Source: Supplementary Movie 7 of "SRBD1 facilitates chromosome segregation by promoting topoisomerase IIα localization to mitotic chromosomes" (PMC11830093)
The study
The authors ask what SRBD1, a little-studied protein that binds DNA, RNA and histones, does in dividing human cells. They use HCT116 colon carcinoma cells in which both SRBD1 copies carry an mAID-mClover degron tag, so that the drug 5-Ph-IAA destroys the protein quickly, and combine this with siRNAs against condensin subunits.

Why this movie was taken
It is the control of the siRNA series. Degron clone 1 was transfected with non-targeting siRNA, held in G2 with the CDK1 inhibitor Ro-3306 for 16 h, given DMSO (no 5-Ph-IAA, so SRBD1 is present), then washed and released just before filming, 48 h after transfection. Red is H2B-mCherry, a histone that marks DNA; nothing else is shown. Single panel, live spinning-disk confocal, 60x objective; 12-16 planes 1 µm apart were taken every 2 min. How the planes were combined is not stated. No clock or scale bar is visible; many file frames are repeats.

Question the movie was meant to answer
How do the shape, position and arrangement of the DNA change over time in a cell that has SRBD1 and normal condensin?

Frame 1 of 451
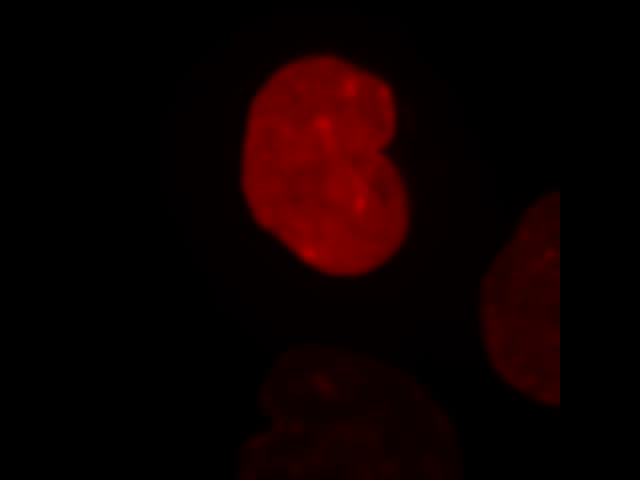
The chromatin of this human colon carcinoma cell is still in its interphase form, spread through the whole nucleus, as expected just after release from a G2 block. H2B-mCherry fills the nucleus almost evenly, with a few brighter foci that are probably compact heterochromatin and faint darker areas that may be nucleoli; no separate threads are resolved. The smooth, sharp border suggests an intact nuclear envelope, though the envelope is unlabelled, and the deep cleft is probably a nuclear fold or lobe, not a sign of division. Two neighbouring nuclei also look uncondensed; their weaker signal probably reflects lower H2B-mCherry expression.

After 16 h in Ro-3306, the DNA should be replicated, with sister chromatids held together by cohesin. Washout lets cyclin B-CDK1 become active. In other work, this kinase promotes condensin-driven chromatin looping, with condensin II acting inside the nucleus and condensin I reaching chromosomes after envelope breakdown; topoisomerase II helps untangle the sisters, and the spindle aligns and separates them. With SRBD1 and condensins both present, this control asks how promptly and cleanly chromatin compacts, aligns and segregates, giving the baseline for the depleted cells.

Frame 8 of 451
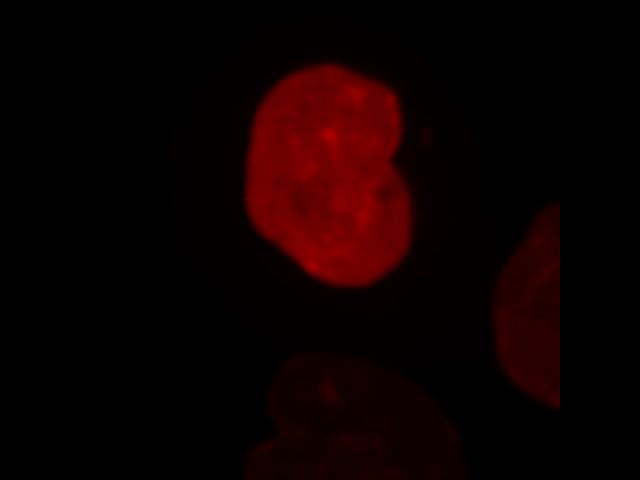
The cell has not visibly entered mitosis: its chromatin still fills the whole nucleus, and no separate chromosomes can be resolved. The smooth border and deep cleft persist, so the nucleus is probably still enclosed by its envelope and lamina, with the fold a stable feature.

Inside, the H2B-mCherry pattern has become slightly patchier. Small dense streaks now show in the lobe below the cleft, and the darker areas, probably nucleoli, stand out more. This could be the first local compaction as CDK1 activity returns and condensin II begins to act on chromatin inside the nucleus. The evidence is weak, though: the change comes in two similar small steps, all three nuclei shift the same way during the first, and foci in a neighbouring nucleus fade too, so a small shift of stage or focus could explain part of it. True prophase should make this texture coarsen progressively into threads. For now, the cell is best read as late G2, or at most the very start of prophase.

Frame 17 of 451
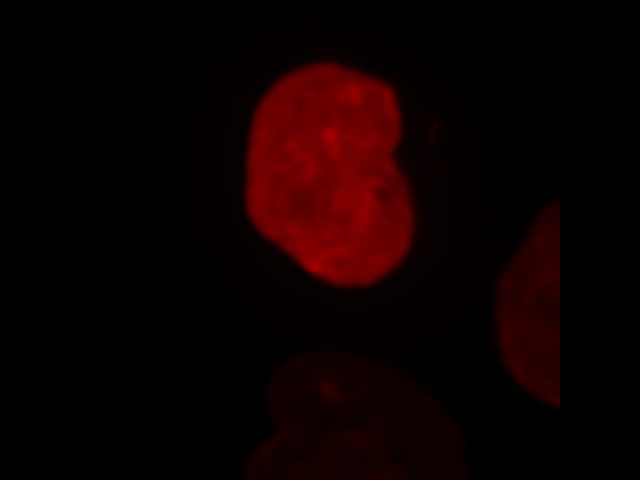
The chromatin has begun to show short, thread-like stretches, which fits the start of prophase better than the earlier patchiness did. A fine, wavy H2B-mCherry strand now stands out midway along the side opposite the cleft, and the compact focus below the cleft has become a longer streak. Condensin II, acting inside the nucleus as CDK1 recovers, could be gathering loops along chromosome axes and making such strands denser than their surroundings.

The changes arrive together in one step, probably a single 2-min acquisition, with near-identical images on either side, so they do not yet amount to a trend; chromatin movement or a focus shift could also bring existing strands into view. The nucleus keeps its size and smooth border, although its cleft is slightly shallower, and the dark areas, probably nucleoli, persist. The chromatin is therefore probably still enclosed, and individual chromosomes remain unresolved.

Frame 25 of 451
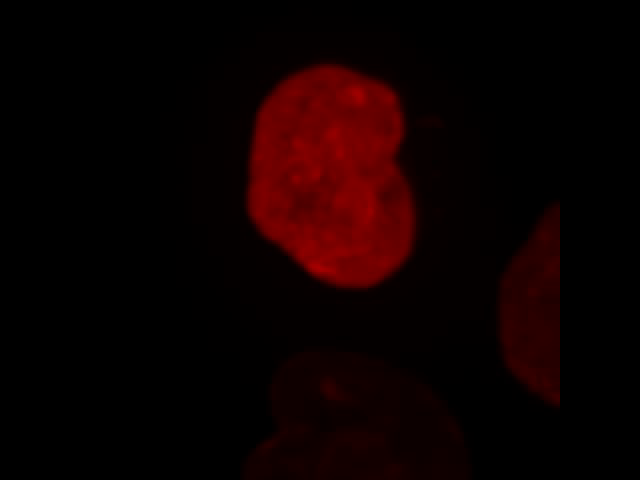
The chromatin is still rearranging within an apparently closed nucleus rather than condensing steadily. The wavy H2B-mCherry strand opposite the cleft has been replaced by two small dense foci around a paler centre, the elongated central focus has dimmed and broken up, and the texture is slightly more granular throughout. The strand did not last or lengthen, so the earlier reading of it as favouring prophase was too strong.

Local chromatin motion, or a slight shift of the nucleus relative to the imaged planes, could turn a strand into spots without any net compaction. Patchy early loop-gathering by condensin II remains possible, since the mottling has not faded, but again the change comes in one early step and then holds. The nucleus keeps its size, cleft and smooth border, and the dark, probably nucleolar areas remain, though the one beside the cleft is more diffuse. Late G2 or very early prophase therefore still fits best, with no sign yet of envelope breakdown.

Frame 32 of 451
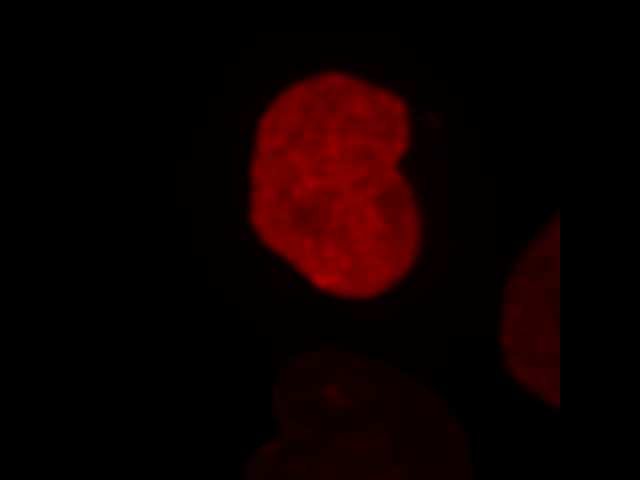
The chromatin is becoming patchier across the whole nucleus rather than at a few isolated spots, which makes early prophase more plausible than before. The H2B-mCherry signal first changes little beyond a rearrangement of foci; in a second step it breaks into many short, dense streaks and grains separated by paler gaps, in both lobes. The bright patch in the lobe above the cleft fades into this texture. Such a widespread change is what condensin II would be expected to produce as it gathers loops along many chromosomes at once while CDK1 activity recovers. The weaker neighbour at the side also looks slightly grainier, however, so sharper focus or less image compression could contribute.

The nucleus keeps its size and smooth outline, its cleft is a little sharper, and the dark, probably nucleolar areas persist. Its chromatin is therefore probably still enclosed, with no individual chromosomes resolved. If this is true prophase, the grains should now persist and coarsen into threads.

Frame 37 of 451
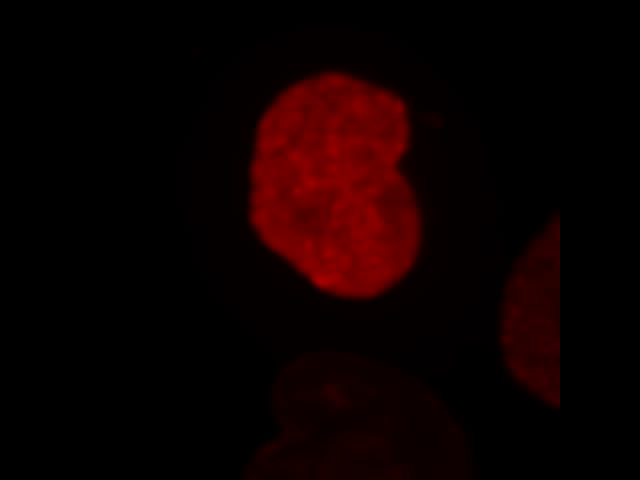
The chromatin does not visibly reorganise over this interval. The same H2B-mCherry grains and short streaks stay in place in both lobes, without lengthening into threads, and the cleft, smooth border and dark, probably nucleolar areas also hold. The paler gaps between grains look slightly crisper, but the neighbouring nucleus beside this cell sharpens a little too and no structure moves, so this is more likely image refinement than new compaction.

The persistence adds little support for prophase, because these frames are probably repeats of one 2-min acquisition and not a later look at the cell. The test set in the last note, whether the grains coarsen into threads, therefore remains open. Early prophase, with condensin II possibly gathering loops inside a probably intact nucleus, remains plausible, but late G2 is not excluded.

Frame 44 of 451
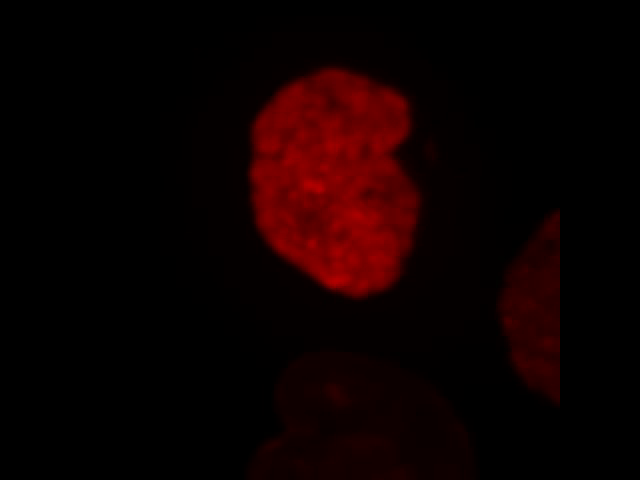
The chromatin is now compacting throughout the nucleus, which makes prophase the best reading. A first step mainly brightens a short central streak and a few foci. After a pause that is probably repeated frames, a second step coarsens the H2B-mCherry texture into thicker clumps separated by darker gaps, most clearly in the lobe below the cleft. This is the coarsening that earlier notes were waiting for, and it fits condensin II gathering loops along many chromosomes as CDK1 activity rises. The side neighbour also turns blotchier, so focus may contribute, or that cell may be starting too.

The broad dim area beside the cleft shrinks to a small dark spot, perhaps because its nucleolus is beginning to disassemble. The cleft deepens, and the border beyond it flattens and becomes slightly uneven. Condensing chromatin, a softening lamina or microtubule pulling could each deform the envelope this way. The chromatin still fills about the same area without scattering, so the envelope has probably not broken down, and individual chromosomes remain unresolved.

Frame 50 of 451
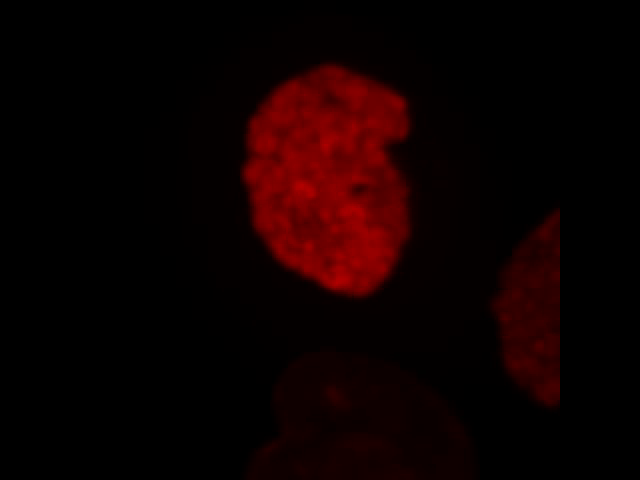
Prophase compaction continues, and the condensing chromatin now seems to be reshaping the nuclear edge. After unchanged, probably repeated frames, one step makes the H2B-mCherry clumps thicker and better separated, including in the lobe above the cleft. Coarsening over a second successive step supports continued loop-gathering by condensin II and makes a chance focus shift less likely. Individual chromosomes still cannot be traced.

The once smooth border becomes finely scalloped, perhaps because dense chromatin lies against the envelope with clearer gaps between clumps. The cleft turns into a squarer notch and the side below it draws inward while the opposite side bulges slightly. Microtubule motors pulling on a softening envelope could do this, though spindle and lamina are unlabelled. The small dark spot beside the cleft sharpens, so it may be a nucleolar remnant or simply a chromatin-free gap. The chromatin stays together, so envelope breakdown is not evident. The side neighbour also becomes blotchier and more angular, so it may be entering prophase too.

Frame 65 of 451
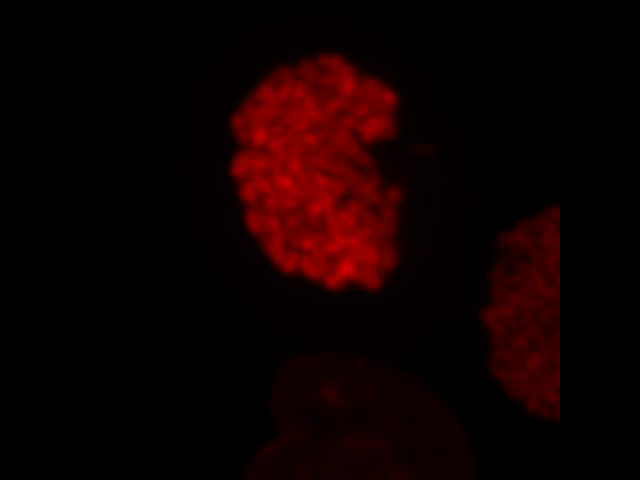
The chromatin has resolved into thick, short rods and threads, placing the cell in late prophase, at or near envelope breakdown. It does so in two steps of nearly equal size, probably two 2-min acquisitions: the first coarsens the H2B-mCherry clumps and scallops the border while the dark spot beside the cleft sharpens, and the second separates the clumps into threads throughout the nucleus. Continued loop compaction by condensin II fits this, and condensin I may now be joining if the envelope has opened. The side neighbour coarsens similarly while the dim lower one stays smooth, so a focus change alone is unlikely and the side cell is probably in prophase too.

The dark spot gives way to narrow gaps between threads, which could mark loss of a nucleolar remnant or simply chromosomes moving into that space. The border becomes lobed, and the cleft widens with threads slanting along it and a small knob below. Microtubules from a nearby centrosome might be pressing or pulling there as the lamina weakens. The chromosomes have not scattered, so breakdown is possible but not shown.

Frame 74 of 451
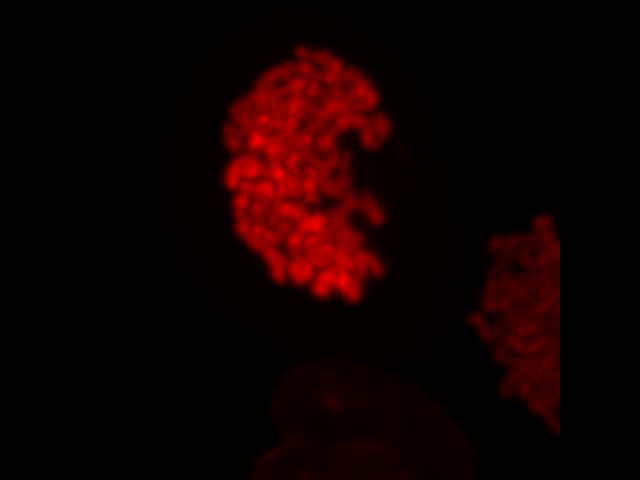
The cell has probably passed envelope breakdown and entered early prometaphase: its chromosomes are no longer held to a common nuclear outline. In a first step, the edge becomes knobbly and a thin chromatin projection reaches into the cleft. After probable repeat frames, a second step resolves thick, curved rods, with one hooked arm below the cleft and another capping its upper lip. H2B-mCherry also brightens, as expected if each chromosome packs its DNA more tightly, though cell rounding or focus could contribute. If the envelope is open, condensin I can now reach the chromosomes alongside condensin II.

The chromosomes draw back from the widening cleft and form a C around it. A centrosome or forming spindle there could push arms aside while its microtubules capture kinetochores, but neither is labelled. The side neighbour goes through similar changes and throws out its own arms, while the dim lower nucleus stays smooth, so the two brighter cells are probably entering mitosis nearly together after release. No alignment is visible yet.

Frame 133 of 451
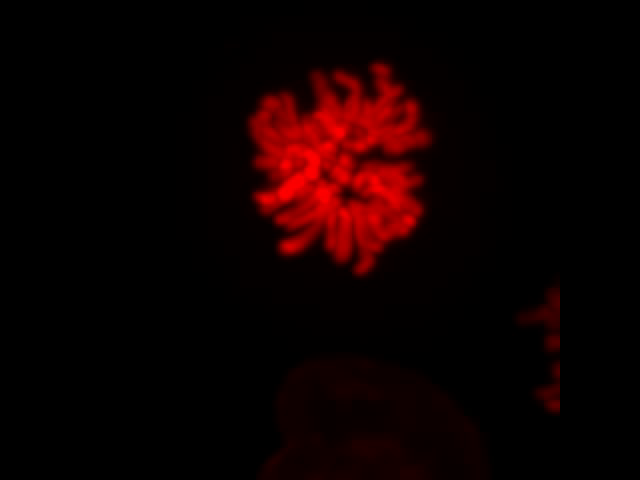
The cell is now clearly in prometaphase, and its chromosomes have rearranged from a C into a radial rosette. Curved arms first reach into the former cleft and separate along the edge. The chromosomes then close around a small chromatin-free centre while the upper group stays partly detached, and finally the arms fan outward as the set draws together and the hole shrinks. In other human cells, chromosomes ring the nascent spindle this way: kinetochores gather near its microtubules while chromokinesins such as Kid push arms outward. Probably we are looking along the spindle axis, although a monopolar spindle could look similar.

The arms have become straighter, distinct rods, some lying in parallel pairs that may be sister chromatids or the two arms of one bent chromosome. This fits continued shaping by condensins I and II. The side neighbour also extends separate arms, while the dim nucleus remains in interphase. No sister separation is visible.

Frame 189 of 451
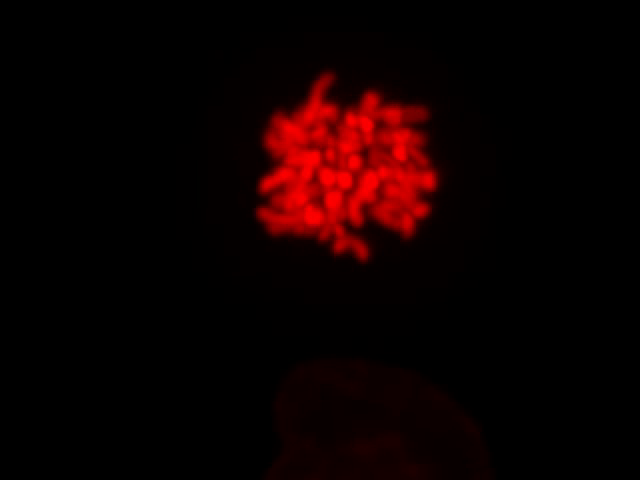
The cell remains in prometaphase, but its chromosomes are leaving the radial rosette for a more compact, less ordered set. The arms first become more evenly radial around the small chromatin-free centre, and the set draws in modestly. The gap then shifts and breaks up as short, bright H2B-mCherry rods and dots occupy the middle. By the end, many arms no longer point outward, though a few still project. Kinetochore microtubules are probably pulling chromosomes inward from the ring towards alignment. The filled centre fits a bipolar spindle seen roughly end-on better than a monopolar one, but does not prove it.

The rods look shorter and stubbier, consistent with further compaction: in other human cells condensin II shortens chromosomes mainly in prophase, while condensin I, arriving after envelope breakdown, compacts them mainly sideways with some further shortening (PMC6028534). The dots are probably chromosomes seen end-on, however, so turning or spindle tilt could foreshorten them too. No sister separation is visible, although movement along the viewing axis could be hidden. The side neighbour's chromosomes withdraw from view, perhaps gathering on its own spindle, while the dim nucleus stays in interphase.

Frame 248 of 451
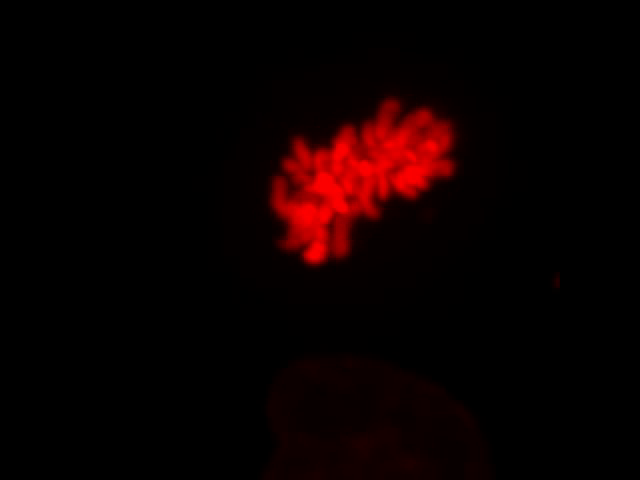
The chromosomes are gathering into a metaphase-like plate, which probably turns from face-on to nearly edge-on as the spindle rotates. The set stays rounded at first, then one side straightens and it narrows step by step across one axis while keeping or slightly gaining length along the other. A tilting disc would do this, and congression by kinetochore microtubules, CENP-E and chromokinesins probably adds to it. The band strongly favours a bipolar spindle, with unseen poles on either side, over the monopolar alternative.

The band briefly pinches at its middle, then evens out, suggesting that chromosomes are still shifting into line. Many arms project from both faces, as expected if centromeres sit near the equator while arms trail or are pushed poleward. The central dots have given way to rods, so foreshortening probably explains much of the stubbiness noted earlier. The plate remains broad and ragged, making this late prometaphase. No sister separation is visible, and the dim nucleus remains in interphase.

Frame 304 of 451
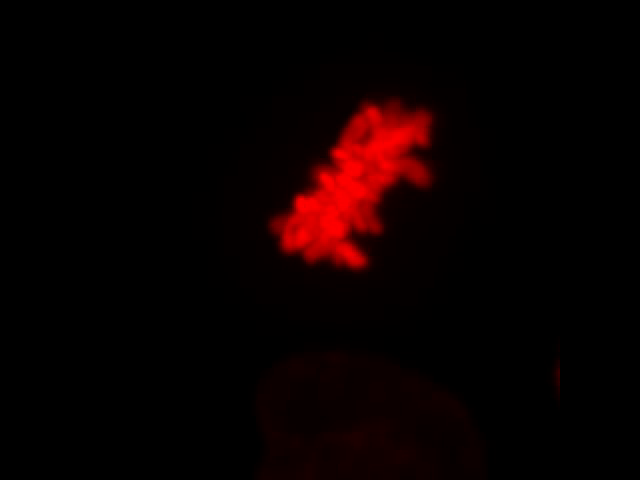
The chromosomes have congressed into a narrower, denser plate, bringing the cell close to metaphase, though not by a steady route. The set first broadens, and a few short rods stand off one face with a gap behind them. These rods merge back, stand off again for one acquisition and then rejoin as the plate narrows, mostly in a single late step, leaving a bright central band. Kinetochore microtubules are probably still correcting attachments and pulling stragglers to the equator, although a change in spindle tilt could also open and close such gaps. The plate also turns by nearly 20° in the imaging plane, perhaps as dynein at the cell cortex pulls on astral microtubules.

Arms still trail from both faces and flare at the plate's ends, so alignment is not quite complete. Two long parallel rods show briefly on one face, either sister arms or two arms of one chromosome. No separation into two sets is visible, so the spindle checkpoint is probably still holding back separase and keeping centromeric cohesin intact. The side neighbour's chromatin briefly re-enters view, while the dim nucleus stays in interphase.

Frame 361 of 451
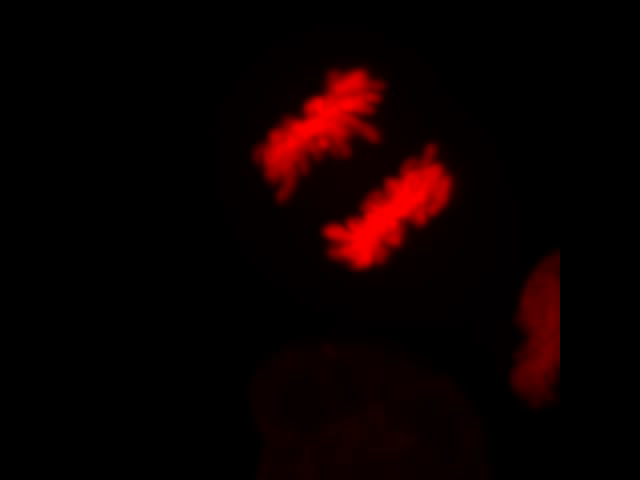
The cell has entered anaphase, and its sister chromatids separate into two sets. The plate first holds nearly unchanged. Over the next three acquisitions it widens into thinner, dimmer rods, as expected when paired chromatids come apart, then opens into a hollow shell with a clear centre; two sets are distinct in the fourth. Checkpoint silencing has presumably let APC/C-Cdc20 destroy securin and cyclin B, freeing separase to cut cohesin. The two-way split rules out the monopolar alternative.

Trailing arms span the gap at one edge until the sets draw apart, then clear. At the opposite edge a dim rod, probably a trailing arm partly out of focus, looks almost detached from the upper set and is drawn back in two acquisitions later, so no bridge or laggard persists. Topoisomerase II and condensins probably finish untangling the arms here, although ultrafine bridges lacking histones would be invisible. Arms trail toward the equator because kinetochores lead poleward. The sets then move apart more slowly and compact into dense bands, at the stage when a second wave of condensin I shortens chromatids in other human cells (PMC6028534); with poles unlabelled, chromosome-to-pole movement cannot be distinguished from spindle elongation.

The side neighbour's chromatin returns as a band with short arms, then smooths, perhaps one of its own anaphase sets. The dim nucleus remains in interphase.

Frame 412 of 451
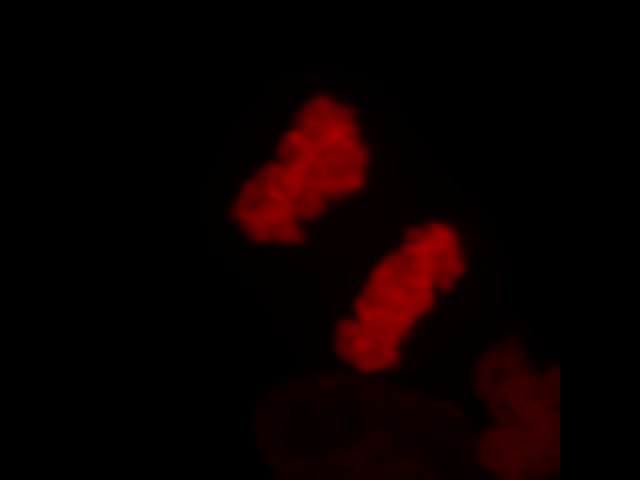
The cell passes from late anaphase into probable telophase. The two sister sets keep moving apart, with the largest advance between two mid-interval acquisitions, and then hold roughly the same spacing, so spindle elongation is probably largely finished. In the last acquisitions both sets travel together toward the dim interphase nucleus, farther than the neighbours shift. The gap stays free of visible bridges or laggards, the clean outcome expected with SRBD1 and condensins present.

Each set loses its trailing arms, and its rods merge into a lobed mass with a smoother edge. As CDK1 activity falls and phosphatases act, Ki-67 is known to let chromosomes cluster (PMC8786303) and BAF helps keep them together while envelope membranes reassemble; here all of these are unlabelled. Each set broadens, the upper by about a third in area and the lower by about a quarter, and its H2B-mCherry dims. The upper set's total signal hardly changes, so the same chromatin is spread over more area, which fits early decondensation or a turn toward the viewer better than bleaching.

The dim nucleus's near edge recedes and flattens, perhaps under pressure from the elongating cell. The side neighbour's chromatin also becomes dimmer, broader and more lobed, supporting its own mitotic exit. Cytokinesis cannot be judged.

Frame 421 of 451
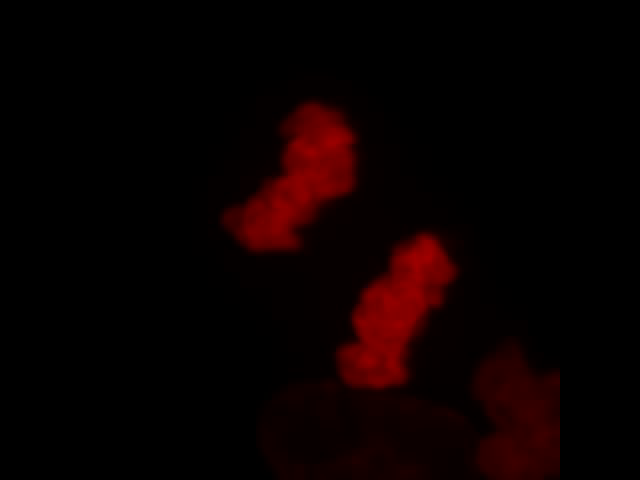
The two sister chromatin sets remain in probable telophase, being remodelled as compact masses while moving a little farther apart. After unchanged, probably repeated frames, both shift the same way in one step, then hold. The neighbouring nuclei move somewhat that way too, so part of this is drift or movement of the whole group. The lower set moves farther than the upper, and the spacing rises by about 6%, so separation has slowed but not quite stopped.

The upper set becomes narrower and more bent, and the lower one shows deeper constrictions between lobes. Chromosome groups may be settling around the former poles as nuclear membranes and lamina reassemble over them, though rotation of the sets could give the same view. The upper set also loses about 15% of its total H2B-mCherry signal in this step while the lower hardly changes, so part of it has probably tilted out of the imaged planes. That weakens my earlier reading of its broadening as decondensation.

The lower set now lies against or over the dim interphase nucleus. No chromatin thread crosses the gap, so segregation still looks clean in this control.

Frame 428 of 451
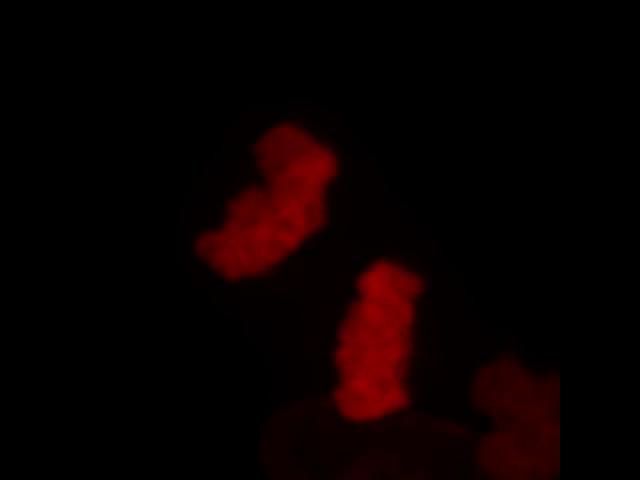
The two sister chromatin sets are still settling in probable telophase, fusing into more continuous masses. Over two steps, probably two acquisitions, the lower set loses most of the constrictions between its lobes and straightens into a compact rod. The upper set's inner edge smooths, and dimmer lobes flank its dense band. Chromosome clustering, with membrane and lamina reassembling around each mass, would produce this. The constrictions I tied to nuclear remodelling were short-lived, so they more likely reflected loose packing or viewing angle. The dimmer lobes could be early decondensation or chromatin lying deeper in the cell.

Both sets move the same way, farther than the neighbours do, so drift alone is not enough. The spacing grows by a further 5% or so in the first step and then holds. The lower set turns clearly out of parallel with its sister, to roughly 20-25° between their long axes. The daughters may be pivoting as they divide and respread, although furrow and midbody are unlabelled. The dim nucleus's near edge recedes further, perhaps under pressure from the lower daughter. No chromatin bridge appears.

